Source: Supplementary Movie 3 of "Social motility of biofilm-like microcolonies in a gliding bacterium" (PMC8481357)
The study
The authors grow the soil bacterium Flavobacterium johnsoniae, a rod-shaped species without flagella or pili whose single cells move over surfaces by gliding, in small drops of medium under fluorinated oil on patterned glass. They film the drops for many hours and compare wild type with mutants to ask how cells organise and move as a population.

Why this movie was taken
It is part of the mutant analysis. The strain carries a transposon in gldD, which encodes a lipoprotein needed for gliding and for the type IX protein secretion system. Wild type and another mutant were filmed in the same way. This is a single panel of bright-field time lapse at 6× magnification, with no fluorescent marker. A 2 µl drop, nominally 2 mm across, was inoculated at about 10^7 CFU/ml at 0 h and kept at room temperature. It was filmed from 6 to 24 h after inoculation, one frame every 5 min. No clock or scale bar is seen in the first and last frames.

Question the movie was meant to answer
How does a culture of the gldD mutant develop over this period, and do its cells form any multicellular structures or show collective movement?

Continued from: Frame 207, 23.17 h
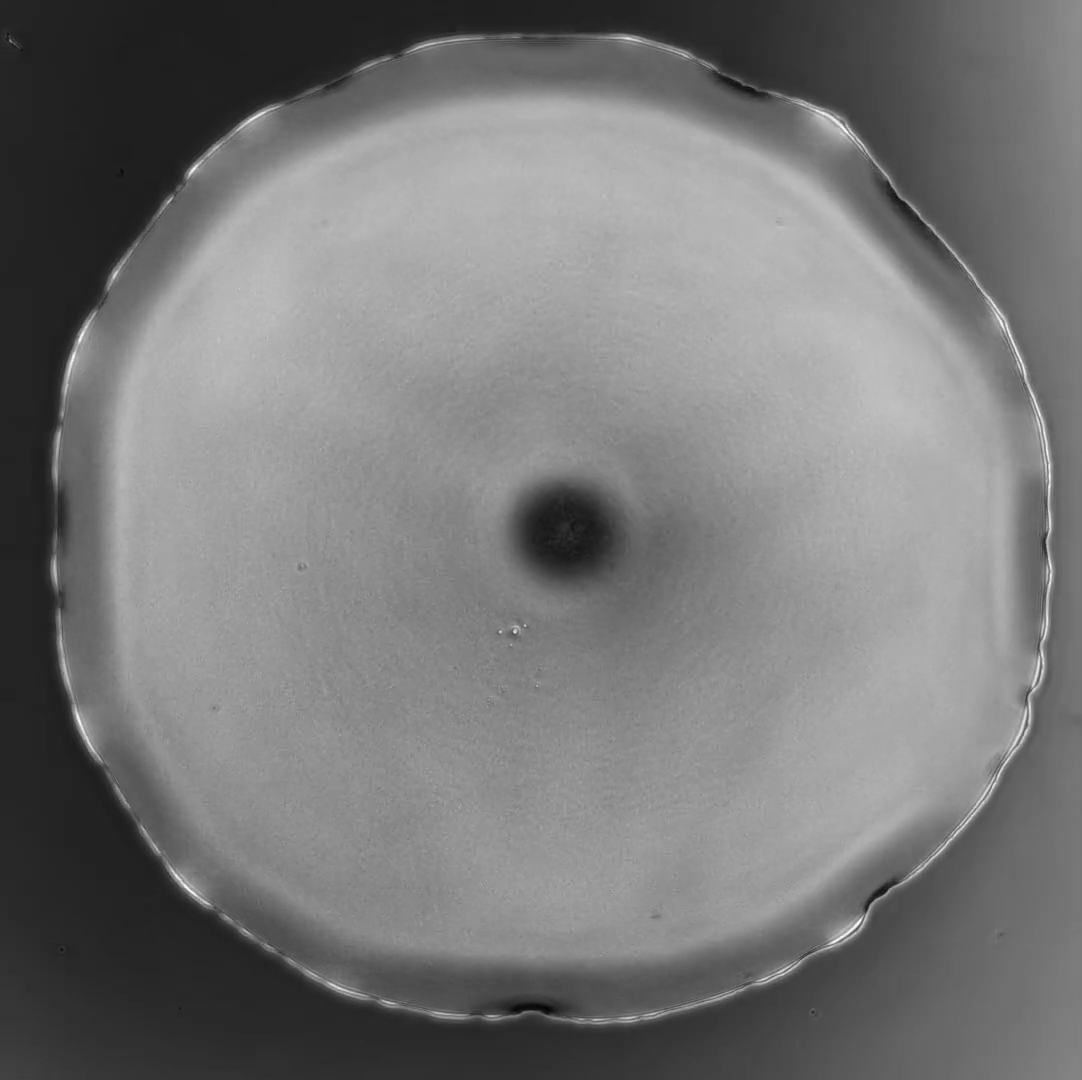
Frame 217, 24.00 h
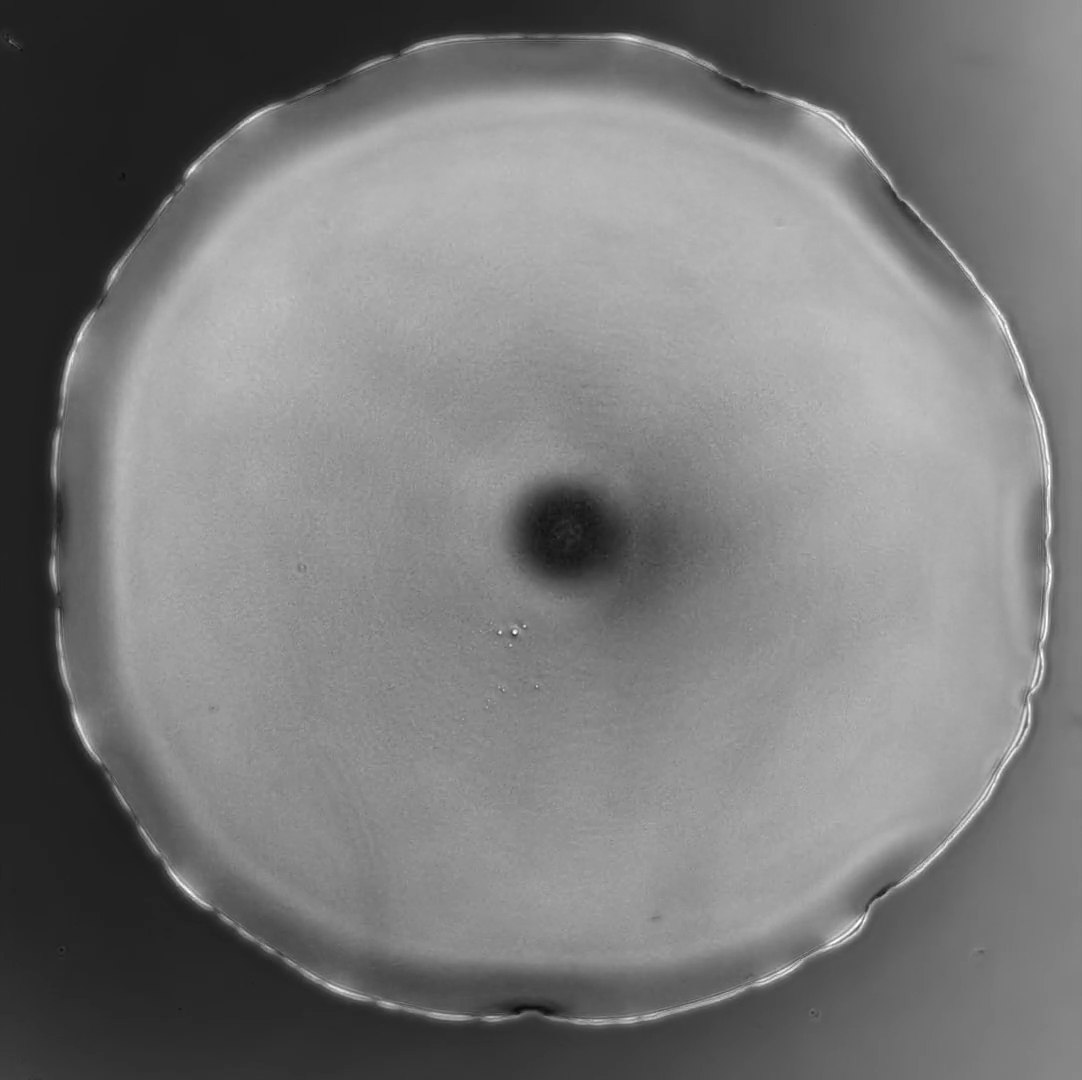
The mutant cells loosen and are gathered once more, in a third round of the same cycle. The lighting is back to its earlier state at 23.25 h, yet the strands are still absent and the pool has thinned to about 18% light loss, so the cells really were dispersed. The wild-type drop also changes abruptly at about this time. From 23.5 h the pool tightens again, to 22% by 23.67 h, with strands clear near the margin by 23.58 h and a fainter streak opposite. This is again about 45 minutes after the previous burst. The lines swing modestly around the centre, and by 24.00 h the opposite streak is gone and the nested strands are faint. Pool and lines rise and fall together, which suggests one recurring flow that gathers passive cells, although folds in a surface layer remain possible.

The population ends unevenly spread, with about 21% light loss in the pool and 8-13% elsewhere. Over the 18 h filmed, the mutant forms no lasting clumps, and no group travels on its own. This fits a requirement for GldD in collective organisation, but the movie cannot separate lost gliding from lost secretion of adhesins.

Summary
This drop holds *Flavobacterium johnsoniae* rods without working GldD. In wild type, an envelope motor drives surface adhesins exported by the type IX system, and rods glide where these grip the glass. The mutant should lack both gliding and secreted adhesins but should still divide.

At 6 h the medium is nearly even. From about 6.3 h cells collect in one loose pool against the margin. It removes about 11% of the light at 8 h and 28% from 10.7 h, while the far side stays almost clear until 11 h. At 10.25-10.42 h the pool tightens and a seam on its midline becomes a dark streak; a partner forms opposite from 10.67 h. The rest of the drop then thickens, and light loss over the whole drop levels off near 14% by about 14.5 h, probably as growth slows, although cells were not counted. The pool and its streak persist to about 18.4 h, then disperse across the drop within about half an hour. Cells gather on the same side again from 20.6 h, and the pool and paired lines tighten and relax together from 22.08 h, in bursts about 45 minutes apart. Flow acting on passive cells explains this best.

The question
At this magnification, the mutant grows into a crowded but loose suspension, and no lasting clumps form and no group travels on its own from 6 to 24 h. The wild-type drop filmed in the same way has dozens of compact microcolonies by 9 h and about a hundred by 14 h, and the fjoh_0352 mutant also forms them, so the assay shows such structures when they exist. Wild-type microcolonies become faint and diffuse by 24 h, so the comparison is strongest at about 9-18 h. The dispersal at 18.5-19.1 h is the best evidence against cohesion: the mutant's pool comes apart and leaves nothing behind.

Limits remain. A thin, weakly cohesive layer at the oil interface and very small clusters are not excluded, individual gliding cannot be resolved, and one drop without a complemented strain is shown. Lost movement cannot be separated from lost secretion here. In other work a *gldD* mutant formed no biofilm, mutants that secrete but hardly move did form biofilm, and a motile but secretion-defective *porV* mutant formed little (PMC8444969), so lost secretion may matter more.

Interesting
1. One-sided crowding holds for about twelve hours, then collapses and returns (6.3-18.4, 18.5-19.1 and 20.6-24 h). The streak lies on the pool's midline with its partner nearly opposite, as expected of a two-sided circulation. The wild-type drop shifts its shading near 22.2, 22.6 and 23.25 h, so a shared temperature change may drive it. I am confident in the pattern, moderately in flow, and unsure of the drive. Tracer beads, temperature logging, and killed-cell or rotated drops would test it.

2. The dark centre shrinks and resettles off-centre (15-22 h) within a nearly fixed outline. It also shrinks in the wild-type drop (about 11-13 h) and the fjoh_0352 drop (from about 13 h), so it does not depend on losing GldD. Cells or their products may alter interfacial tension, but evaporation could too. Side-view profiles and cell-free drops would help.

3. Two changes are probably optical. Coarse ripples at 19.5-20.3 h coincide with a loss of sharpness in all three drops, and the altered rim and centre at 23.17 h come with a one-frame change in lighting. Neither should be read as biology; fixed reference beads and focal stacks would confirm this.

